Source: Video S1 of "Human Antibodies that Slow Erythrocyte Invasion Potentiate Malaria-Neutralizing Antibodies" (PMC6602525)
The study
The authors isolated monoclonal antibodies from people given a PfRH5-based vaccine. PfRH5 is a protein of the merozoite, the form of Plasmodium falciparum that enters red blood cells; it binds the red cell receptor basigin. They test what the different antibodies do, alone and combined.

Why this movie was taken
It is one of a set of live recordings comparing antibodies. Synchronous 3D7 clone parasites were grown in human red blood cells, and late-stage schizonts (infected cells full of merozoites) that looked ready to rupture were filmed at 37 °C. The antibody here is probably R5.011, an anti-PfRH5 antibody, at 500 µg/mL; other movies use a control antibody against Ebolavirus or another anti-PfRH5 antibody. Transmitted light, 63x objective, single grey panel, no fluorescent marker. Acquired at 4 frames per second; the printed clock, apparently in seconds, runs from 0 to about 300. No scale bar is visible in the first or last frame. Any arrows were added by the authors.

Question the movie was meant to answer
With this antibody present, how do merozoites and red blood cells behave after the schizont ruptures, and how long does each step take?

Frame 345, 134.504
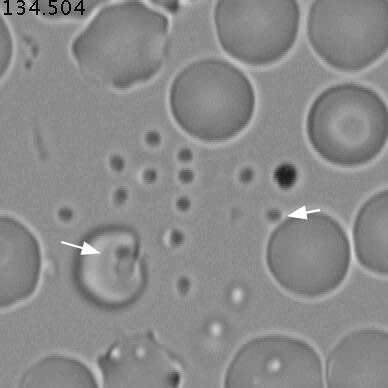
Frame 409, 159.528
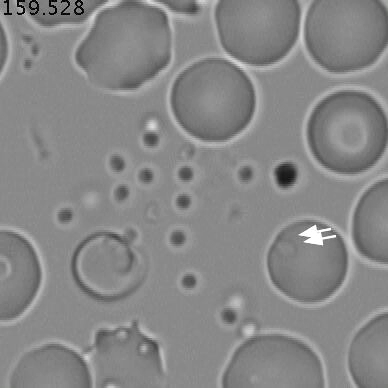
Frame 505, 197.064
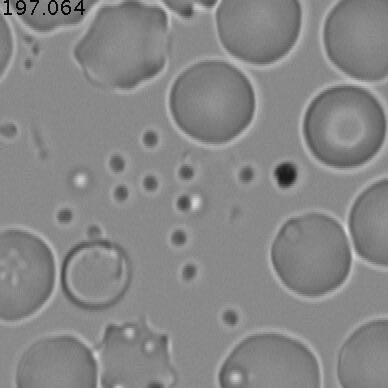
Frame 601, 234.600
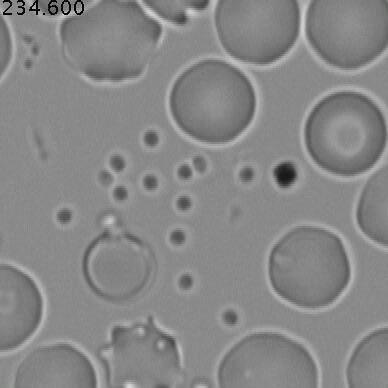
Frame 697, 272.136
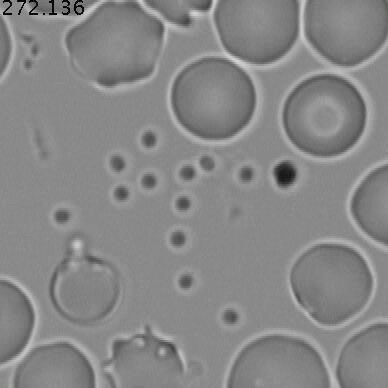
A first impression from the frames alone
A contacted red cell rounds up to about the width expected of a sphere of unchanged volume, does not crenate, and stays that way. Frames: the cell starts as a smooth disc, opens almost face-on near 121 s already narrower, and is a compact circle of roughly 70-75% of its original width from the 150s to the end. No spikes appear. Established: a normal disc that becomes a sphere without losing volume shrinks to roughly 0.7 of its diameter, because a disc carries much more membrane than its volume needs. Inference: the endpoint fits sphering without water loss better than simple dehydration. A large share of the membrane area must then be hidden, internalised or shed. One merozoite vacuole seems too small to hold it, so several internalisations, a deep invagination or vesiculation should be considered. With a merozoite still outside, this could be a host response to parasite secretion that is separate from the echinocyte response.

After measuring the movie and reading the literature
Two invaded red cells rounded without obvious spikes
Two of three red cells that the authors marked as successfully invaded, one under each of two antibodies, shrank to about four-fifths of their width and turned round without obvious spikes, while the third narrowed by about 5%; why is untested.

A merozoite entering a red cell wraps itself in host membrane. The reader saw one contacted cell become a small smooth circle and asked where its membrane went. Cause cannot be tested here: the movies give no 3D area, volume or parasite count.

The shape change is real. The cell is a flat disc until about frame 59, tumbles, folds at the parasite site near frames 337-421, and is a compact circle from about frame 385 to the end. Its width is steady over 177 sampled frames, and no spikes are seen although a crenated neighbour shows they would be visible. An uncontacted cell keeps its width.

The stated size does not hold well. Like-for-like edges give about 0.83 of the starting width; the range across edge definitions is 0.70-0.83. An equal-volume textbook sphere is 0.68-0.74. A sphere at 0.83 would need about half as much volume again but no membrane loss. So "a large share of membrane must be hidden or lost" does not follow from width alone: a closed cup or swelling also fits. The persistent fold favours some hidden membrane. Interior darkening argues against a ghost, but it also occurs in a cell that barely narrowed and not in the rounded mmc3 cell, so it does not prove thickness.

Counts over all three movies: 2 of 3 cells with success arrows rounded, one under R5.011 and one, with three arrows, under the control antibody (ratio about 0.76-0.79, or 0.83-0.87 against a distorted baseline frame). The third narrowed about 5%. In the movie without successful entry, 0 of 3 tracked cells rounded. The effect is therefore not peculiar to R5.011 and is compatible with entry, but entry, secretion and parasite number are not separated.

The reader's leaning to a response apart from invasion is weakened, because the authors mark this cell as invaded. Several entries are plausible: three merozoite-like bodies lie on or in it at frame 135, but only one success is marked.

The source paper reports invasion times; Figures 7 and S7, the video legends, the Methods passages and the supplement search show nothing on rounding. The nearest opened paper, PMC8206130, already shows in 3D that entry removes membrane stepwise and makes the cell more spherical at once. What remains is a lasting smooth form in two cells, where spikes would be expected 30-70 s after entry. Membrane dye, 3D imaging and counts of parasites per cell would decide between membrane uptake, cup and swelling.

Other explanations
(1) Closed cup/folded cell viewed face-on, membrane hidden and not lost, about 20%. For: fold and double outline; ratio above an equal-volume sphere. Against: outline stays circular as the cell drifts. Could be a stage of the best account.
(2) Osmotic swelling with membrane area kept, about 20%. For: measured 0.83 almost equals the width of a sphere with unchanged area; smooth, no spikes. Against: no lysis in about 140 s; a folded cell is not what swelling predicts. Not tested.
(3) Secretion response separate from entry, about 8%. For: a merozoite stays attached outside. Against: success arrow on this cell; 0 of 3 cells round in mmc4, but there the blocking antibody may also stop secretion, so this is not a clean test.
(4) Water loss alone, about 4%. Against: round and smooth; volume not measured.
(5) Lysis to a ghost, about 2%. Against: interior is not lighter than background late.
(6) Focus change alone, about 1%. Against: neighbour constant at 83.5-84 px.

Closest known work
Nearest: PMC8206130 (opened, passages): 3D light-sheet; area falls stepwise with single or double invasion, matching summed vacuole area in 16 erythrocytes, with immediate rise in sphericity, then echinocytosis. Same: rounding upon entry. Differs: true 3D measures; a lasting smooth round form is not described in passages read. That form, in two cells, is all that is left as new.
PMC3610737 (opened): ring-infected cells lose a mean 9.6% of area and are slightly more spherical; hours later, milder.
PMC3515438 (opened): P. falciparum echinocytosis begins 30-70 s after entry and lasts about 426 s; spikes would be expected here.
PMC4344246 (opened by keyword): similar filming; no sphering passage found.
PMC12116788 (opened): greater area loss without PV6; different stage.

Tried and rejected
Gradient-threshold segmentation failed (19 of 385 frames); replaced by ray-based fits. The gradient fit locked on inner or outer edges (58-68 px), so dark-rim and outer-half-height measures were used. Tracking failed on the stomatocyte-like cell and automated mmc3 series; mmc3 rests on six single frames, and its bracket values (ratio about 0.75-0.80) used fixed centres, with frame 300 off-centre (55 px). mmc4 tracks wander (80.1-89.0, 75.6-81.2, 75.1-85.5 px). Interior darkening as proof of thickness was dropped: it did not repeat in mmc3. Not done: count of internal parasites, roughness score, width of the black-arrow cell in mmc3. Searches found no direct description of smooth sphering after multiple entry.

